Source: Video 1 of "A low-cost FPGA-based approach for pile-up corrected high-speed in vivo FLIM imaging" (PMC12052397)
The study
The authors build low-cost photon-counting electronics for two-photon fluorescence lifetime imaging (FLIM), with a hardware correction for distortions at high photon rates, and test it on solutions, brain slices and living mice.

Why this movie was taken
It tests fast lifetime imaging in tissue. An acute cortical slice (300 µm, 34 °C) from a Thy1.2-ATeam1.03YEMK mouse, with the ATP sensor in neurons, is perfused with sodium azide (NaN3, 5 mM), a blocker of mitochondrial respiration; the grey bar marks application, from about 60 s. Colour is method-of-moments lifetime per pixel, 1.2 ns (violet/blue) to 2.2 ns (red). Left: about 3 Hz, 256 × 256 pixels. Right: same data, every three frames binned (1 Hz). Bottom: frame-averaged lifetime at 3 Hz, with longer lifetimes lower on the axis; the whole curve is always drawn and a red line marks the current time. Imaging ran 50 s per minute, with 10 s gaps, over about 230 s; playback is 10× real speed. Scale bar probably 40 µm (given for the related figure, not the video).

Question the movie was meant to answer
Does the sensor's lifetime change after NaN3, when and in which parts of the field, and how clearly is this seen at each frame rate?

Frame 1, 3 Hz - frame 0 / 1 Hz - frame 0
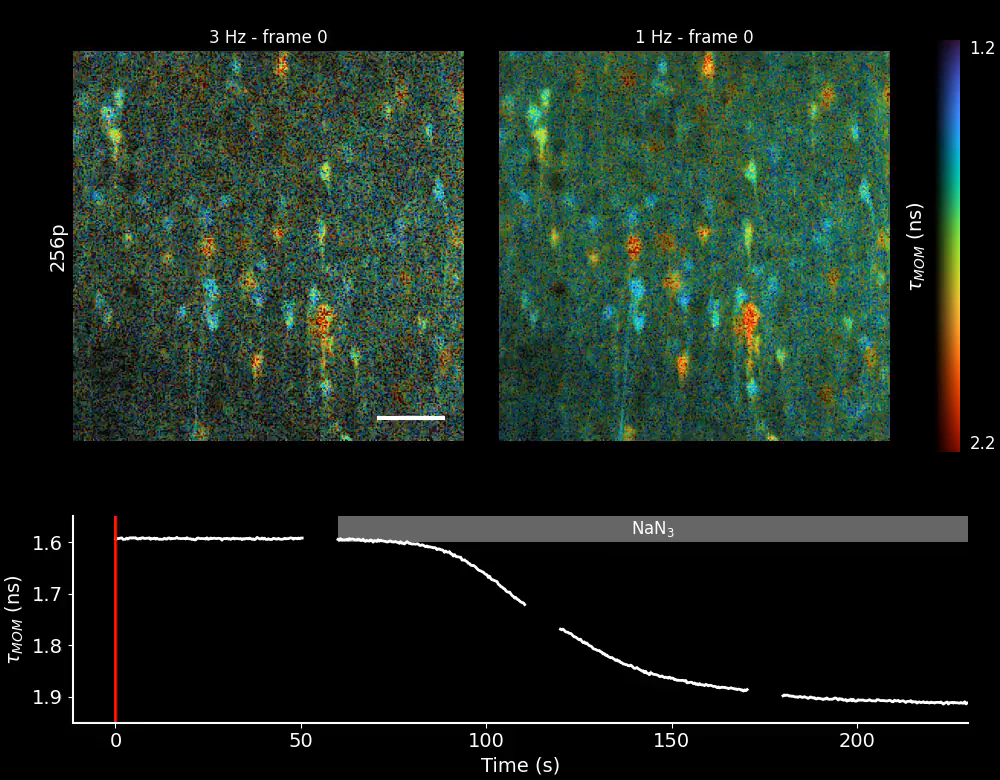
These are cortical neurons in an acute slice, expressing ATeam1.03YEMK, a FRET sensor in which a bacterial ATP-binding subunit links a cyan donor to a yellow acceptor. ATP binding draws the two fluorophores together and speeds the donor's decay, so a short lifetime reports high ATP and a long one low ATP.

Neurons spend much of their ATP on ion pumping, chiefly by the Na⁺/K⁺-ATPase, and on synaptic transmission. Mitochondrial oxidative phosphorylation normally supplies most of it, with glycolysis adding a smaller share. Azide inhibits cytochrome c oxidase, so the experiment asks how long ATP holds once respiration is blocked, and whether somata and neuropil lose it together.

At time zero, before azide, the tissue holds a steady ATP balance: the field averages about 1.59 ns, and the pre-drawn baseline stays flat. Somata, some with processes running in parallel that are probably apical dendrites of pyramidal cells, sit in a fairly uniform, short-lifetime neuropil of fine neurites. The cell bodies differ widely: many match the neuropil or read shorter, while a few read much longer, including a large soma near 2 ns whose process reads in between, at about 1.75 ns. Those cells probably have low ATP, perhaps from slicing injury, or carry sensor that cannot respond. pH is an unlikely cause of so large a gap, because in cultured cells it shifts this sensor's lifetime only slightly (PMC7704050). The 1 Hz binning makes these differences clearer by collecting more photons per pixel.

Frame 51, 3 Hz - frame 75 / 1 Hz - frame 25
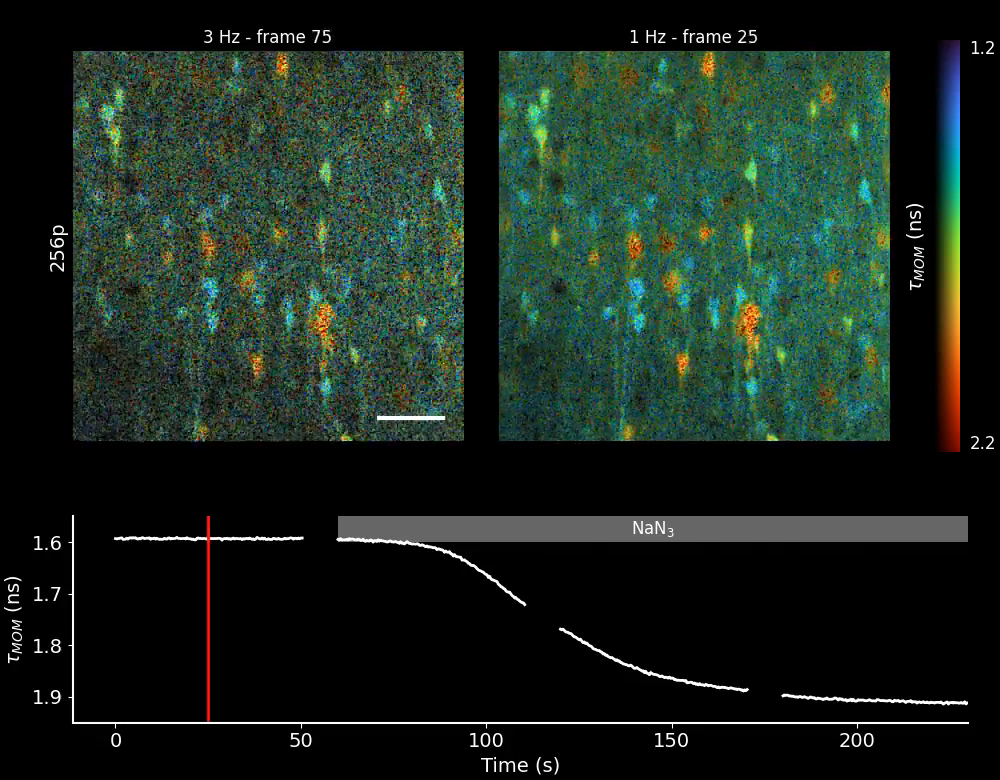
The neurons hold their ATP steady through these 25 s: respiration is still unblocked, and the field average stays at about 1.59 ns. ATP production is probably matching use by ion pumps and synapses, although a flat reading cannot show how fast ATP is turning over. The scanning itself causes no detectable energy loss over this period, so a later drift would be hard to blame on illumination alone.

The differences between somata persist too. The large soma and its process keep their long lifetime, while neighbouring cell bodies stay short, in both the 3 Hz and 1 Hz images. Photon noise would not pick out the same cells repeatedly, so these are lasting differences. The long-lifetime cells are not visibly getting worse, which argues against rapid ATP collapse under way now; stable low ATP after earlier injury, or sensor that no longer responds, remains possible.

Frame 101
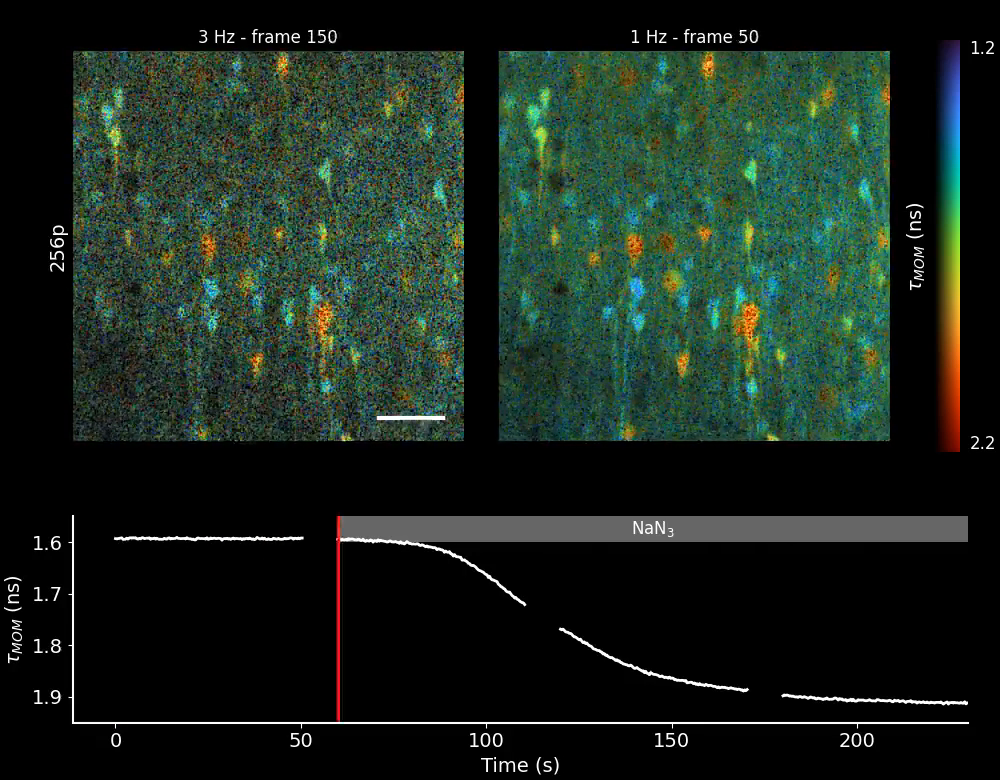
The neurons reach the start of azide application with their ATP balance intact: the field average is still about 1.59 ns, and the same somata keep their long or short lifetimes at both frame rates. The 10 s without recording brought no appreciable step either, so the tissue has a stable starting point.

No response is expected yet, because the bar marks when azide is applied, not when it reaches cytochrome c oxidase. The drug must first cross the bath and diffuse into the slice. Even then, phosphocreatine and glycolysis can probably hold ATP up for a time. The sensor itself should hide little of an early fall: inside slice neurons at room temperature it is half-occupied at about 2.6 mM ATP, near resting levels of roughly 2 mM (PMC7186936), so it is probably far from saturated. A delay from here would therefore reflect drug delivery and energy reserves more than a blind sensor, although the field average cannot separate those two.

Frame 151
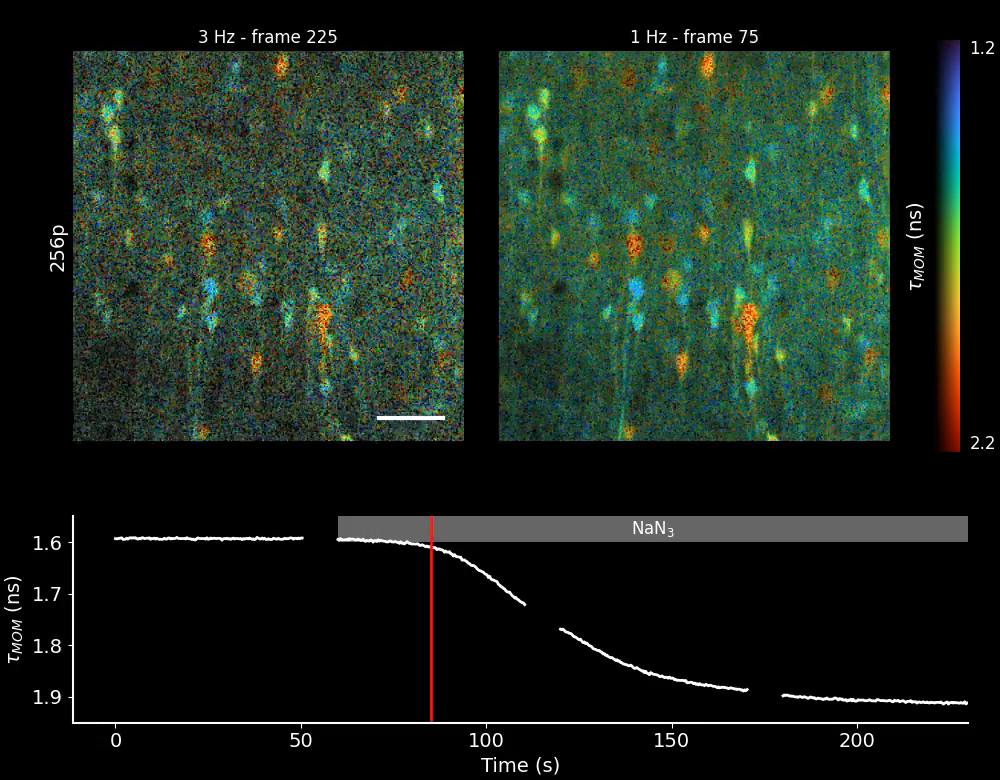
Some neurons are now starting to lose ATP ahead of the rest of the tissue. The field average has risen only from 1.594 to 1.608 ns some 25 s after azide application began, with about half of that rise in the last seven seconds. Several short-lifetime cell bodies have already lengthened by about 0.03–0.06 ns, while the neuropil has gained only about 0.01 ns. These leaders are scattered among unchanged cells: the lower of two adjacent short-lifetime somata has begun to lengthen, while the upper has not. Azide has therefore probably reached mitochondria in the imaged plane, and the leaders probably pump ions harder, or hold less phosphocreatine or glycolytic capacity, than their neighbours.

The gradual bend, rather than a step, fits rising drug concentration and draining phosphocreatine, in unknown proportions. Acidification should not add to the rise, because lower pH slightly shortens this sensor's lifetime in cultured cells (PMC7704050). The large soma stays long. The leaders' shift can be made out at 1 Hz; at 3 Hz, photon noise hides so small a change in individual pixels, whereas the frame average resolves the start.

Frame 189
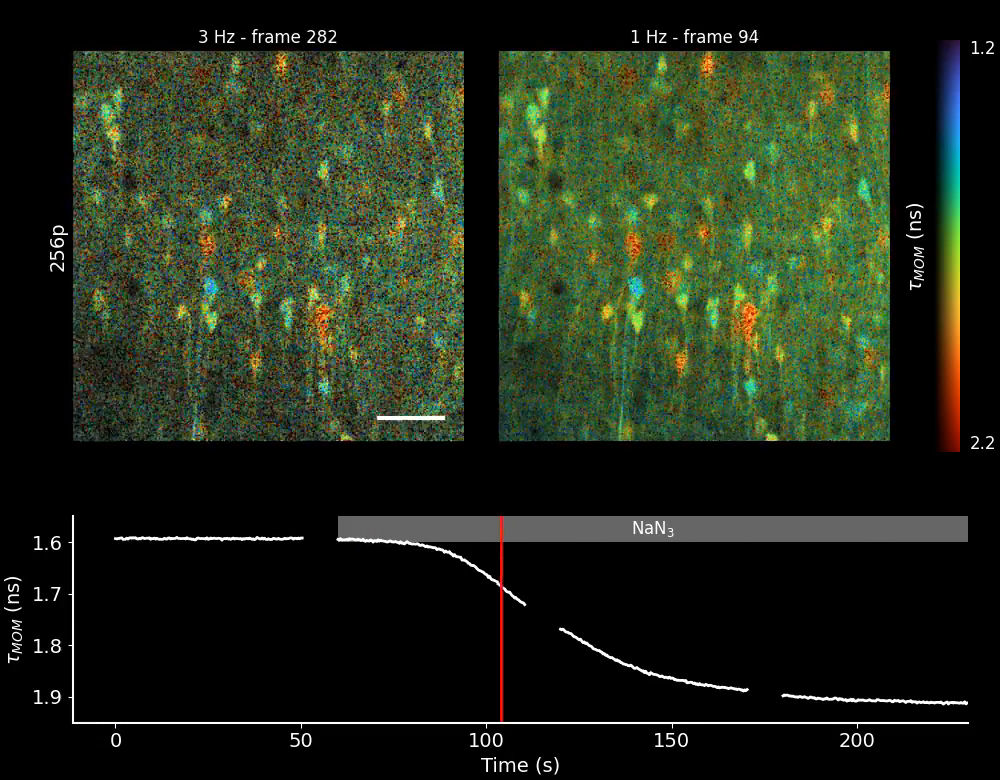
The neurons are now losing ATP faster, and individual cells are failing at different times. The field average climbs from 1.61 to about 1.68 ns in 19 s, more steeply in the second half, as expected if azide is blocking more respiration while phosphocreatine runs down.

The somata that led the loss have pulled further ahead: they are now about 0.15–0.25 ns above baseline and mostly longer than the neuropil, which has gained only about 0.09 ns. The neuropil lengthens across the field without an obvious front, so uneven drug arrival across the slice is an unlikely reason for these differences. Of the two adjacent short-lifetime somata, the lower has now shifted by nearly 0.2 ns while the upper has gained only about 0.05 ns. Drug delivery should be similar for such close neighbours, so they probably differ in ion-pumping load, glycolytic capacity or phosphocreatine reserve. A third group, including the cluster near the slice region's upper edge, also lags behind the neuropil.

The large long-lifetime soma changes little, perhaps because its sensor has little range left. These somatic switches are visible even at 3 Hz; the diffuse neuropil shift is clearer at 1 Hz.

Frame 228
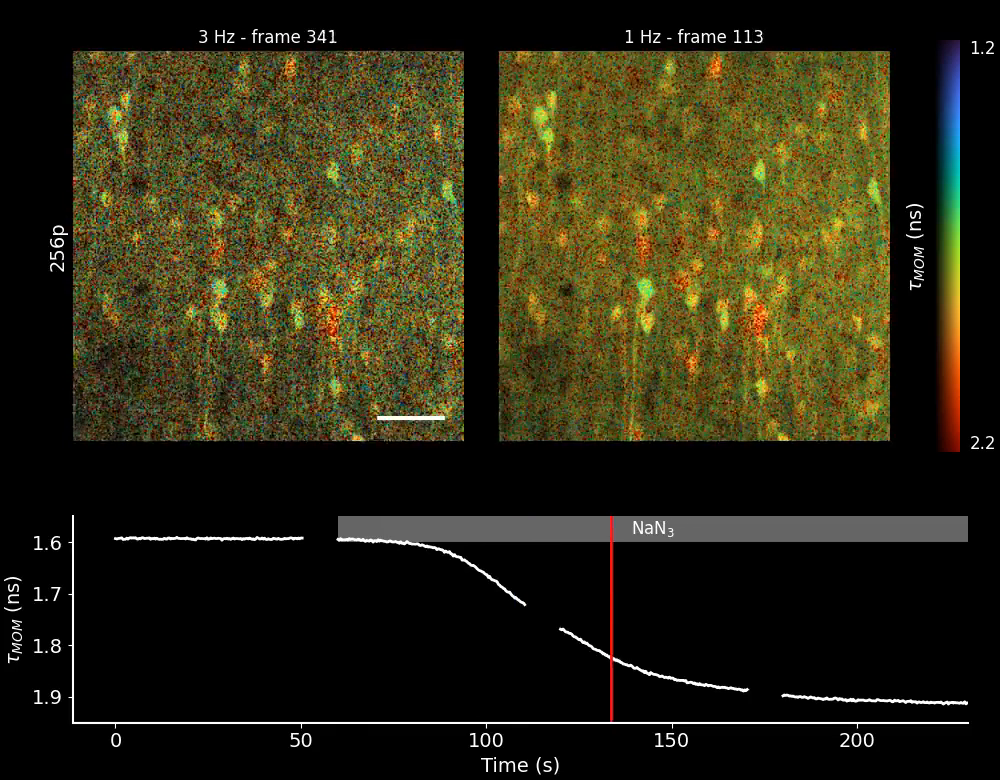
The neurons are now losing ATP throughout the field, with the average lifetime climbing from about 1.68 to 1.82 ns over 30 s. Neuropil has lengthened almost everywhere without a visible front, fitting widespread block of respiration, and the shift is now obvious even at 3 Hz. The upper of the two adjacent somata lengthens too, by about 0.17 ns, as does a soma below the large long-lifetime one, so their ATP loss was delayed rather than prevented. The cluster near the slice region's upper edge, which began slightly longer than the neuropil, has been overtaken and now reads shorter, so a short baseline cannot explain every laggard; larger reserves or lower demand are likelier.

The rise continued through the recording gap and has begun to slow. ATP use may be falling as pumps run short of substrate, with glycolysis supplying some ATP, but a sensor nearing its ATP-free state would flatten similarly. The large long-lifetime soma still changes little, although its process lengthens, so contrast across the tissue shrinks. The cells have moved sideways by roughly 5 µm with a slight distortion of the field, from slice movement or early swelling, so fading of individual somata may reflect a changed focal plane rather than injury.

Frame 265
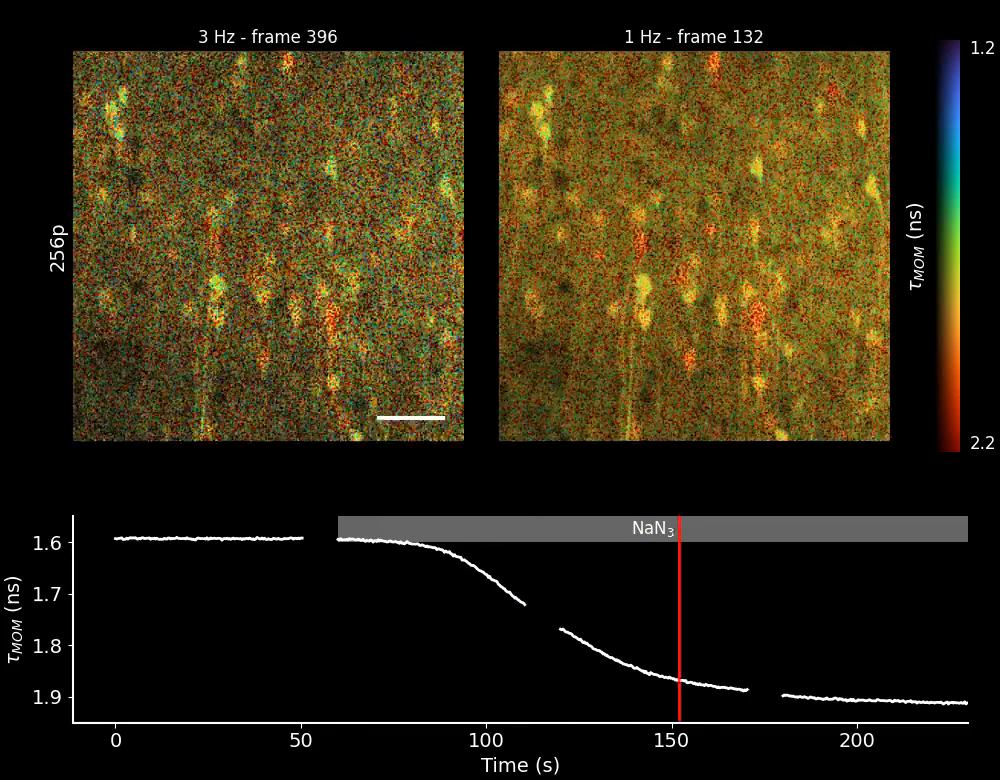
The neurons that held on longest are now losing ATP too, while loss slows across the tissue as a whole. The field average rises only from about 1.82 to 1.87 ns in 18 s, roughly half the previous pace, and most of the gain comes in the first half. The upper of the two adjacent somata and the other short-lifetime cell bodies lengthen clearly in the 1 Hz image, so their reserves or lower demand bought time, not protection. They still read shorter than the neuropil, as do some parallel processes, probably apical dendrites, by a small margin.

Because these laggards are still changing, the slowing average mainly reflects the neuropil, which is probably approaching either its lowest ATP level or the sensor's ATP-free limit. Glycolysis may still supply a little ATP; lifetime alone cannot tell. The large long-lifetime soma stays long, so differences between cells shrink further. At 3 Hz, noise partly masks this convergence. The sideways movement partly jumps back within a few seconds, which points to mechanical slippage or repositioning, but the field is now also about 1% wider along one axis than before azide. That stretch could be early swelling as ion pumping fails, or bending of the slice.

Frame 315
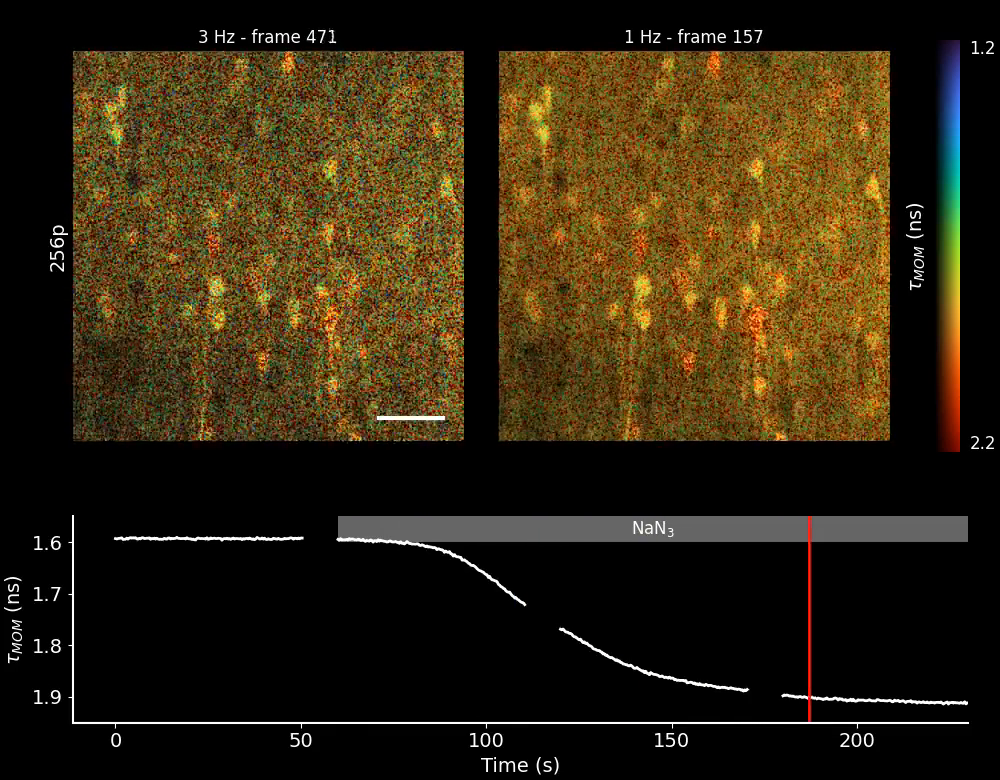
The neurons are settling at a new, low-ATP state. The field average creeps from about 1.87 to 1.90 ns in 35 s, roughly two-fifths of the previous pace, and the rise persists through the recording gap. Since lifetime keeps lengthening without scanning, light exposure is probably not driving it; continued block of respiration is the simpler explanation.

The remaining loss includes the laggards: the upper of the two adjacent somata and the cluster near the slice region's upper edge lengthen further at 1 Hz, yet still read shorter than the surrounding neuropil. Their persistence suggests that glycolysis may be holding some ATP in these cells; a more acid cytosol, which slightly shortens this sensor's lifetime in cultured cells (PMC7704050), or background could also contribute. The neuropil lengthens slightly, while the large soma and its process stay long. No sudden second drop or spreading front appears, so nothing here points to a wave of anoxic depolarisation, although an ATP sensor does not report voltage. In rat cortical slices deprived of both oxygen and glucose that wave came after roughly 10 min (PMC6305551), much later than this. At 3 Hz, these late differences lie close to pixel noise.

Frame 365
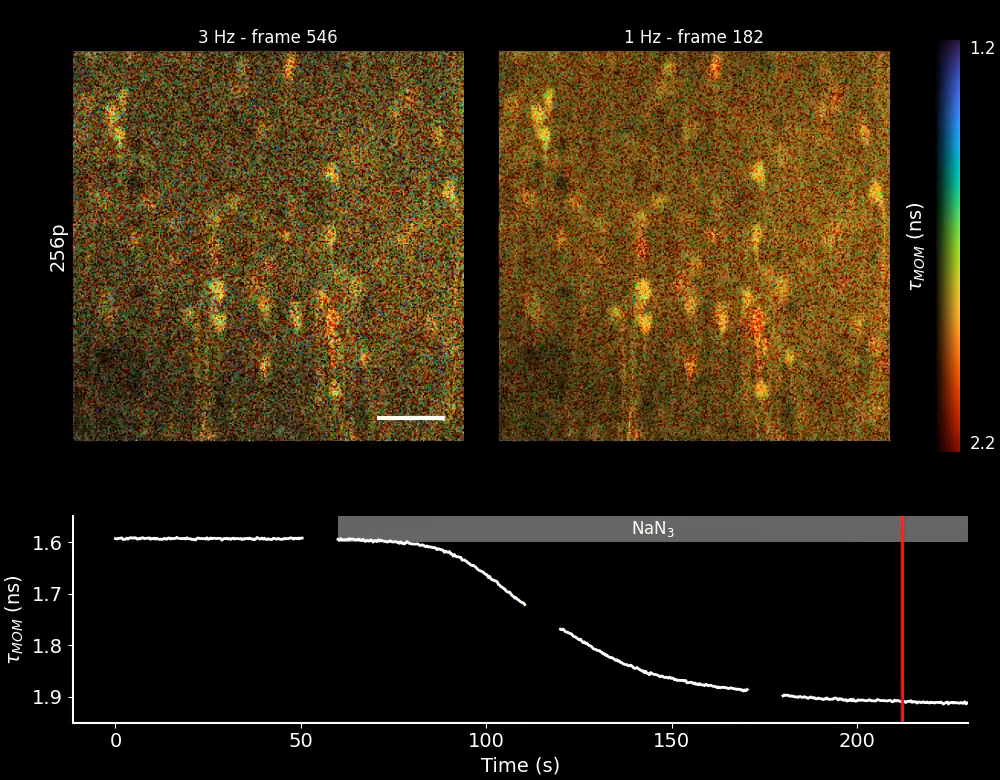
The neurons have nearly reached a plateau at low ATP. The field average lengthens only from about 1.90 to 1.91 ns in 25 s, roughly one-twentieth of its fastest pace, and the neuropil shows no further change that stands out from noise, even at 1 Hz. Azide is still present, so the movie does not test recovery.

The tissue has not converged on one lifetime. The two adjacent somata and the cluster near the upper edge stay shorter than the neuropil and now change little, while the large soma and its process stay longer. If every sensor were ATP-free in the same surroundings, these gaps should nearly close. The laggards, and perhaps the neuropil, may therefore keep some ATP, with glycolysis balancing reduced use; differences in pH or background fluorescence could also keep them apart. The field is still stretching slowly, now about 1.3% along one axis, which could be gradual swelling of energy-starved cells or simple bending of the slice. Fading of a few somata more likely reflects the changed focal plane than death.

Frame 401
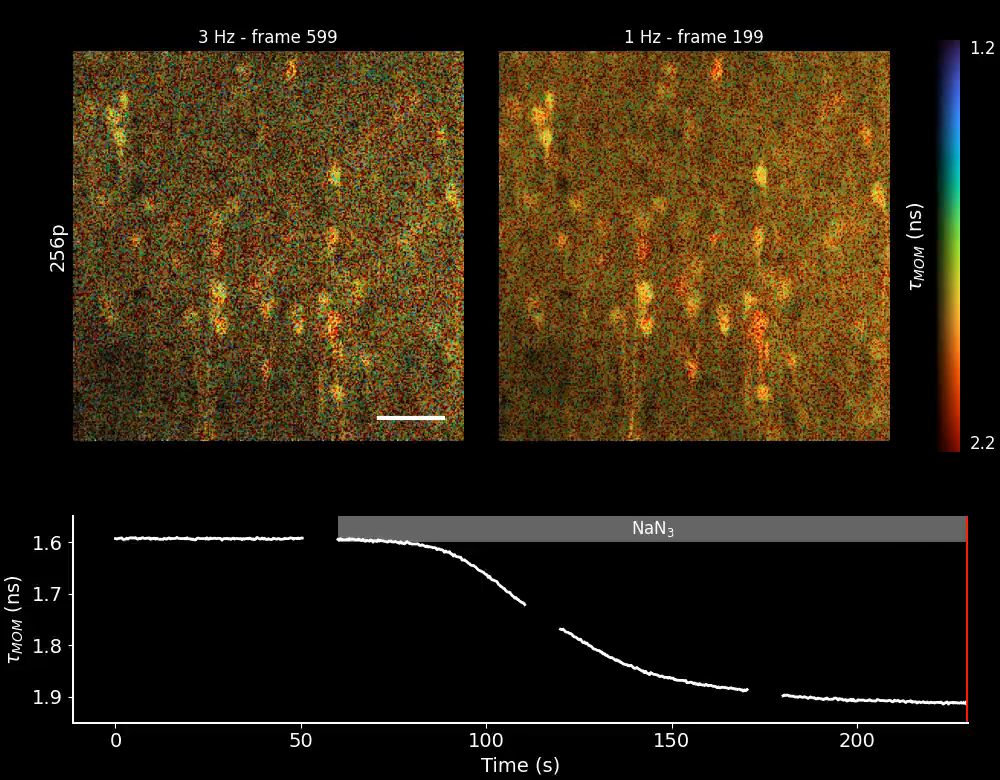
The neurons end the movie close to a low-ATP plateau: the field average lengthens by less than 0.01 ns over the last 18 s, to about 1.91 ns, and the neuropil does not visibly change. ATP use has probably fallen to nearly what glycolysis can supply, unless most of the sensor is already close to its ATP-free limit.

Several laggards, including the cluster near the slice region's upper edge and the two adjacent somata, may read slightly longer at 1 Hz, but this barely exceeds flicker, and at 3 Hz noise hides it. They remain shorter than the neuropil, while the large soma and its process remain longer.

Overall, the average rose about 0.32 ns, reaching half that change roughly 55 s after azide application began. That time includes drug delivery as well as reserve depletion. Cells differed widely around it: the leading somata passed half of their own change about 35–45 s after application and the laggards about 65–70 s after, with the neuropil between them. Without washout or calibration, neither recovery nor residual ATP can be judged.

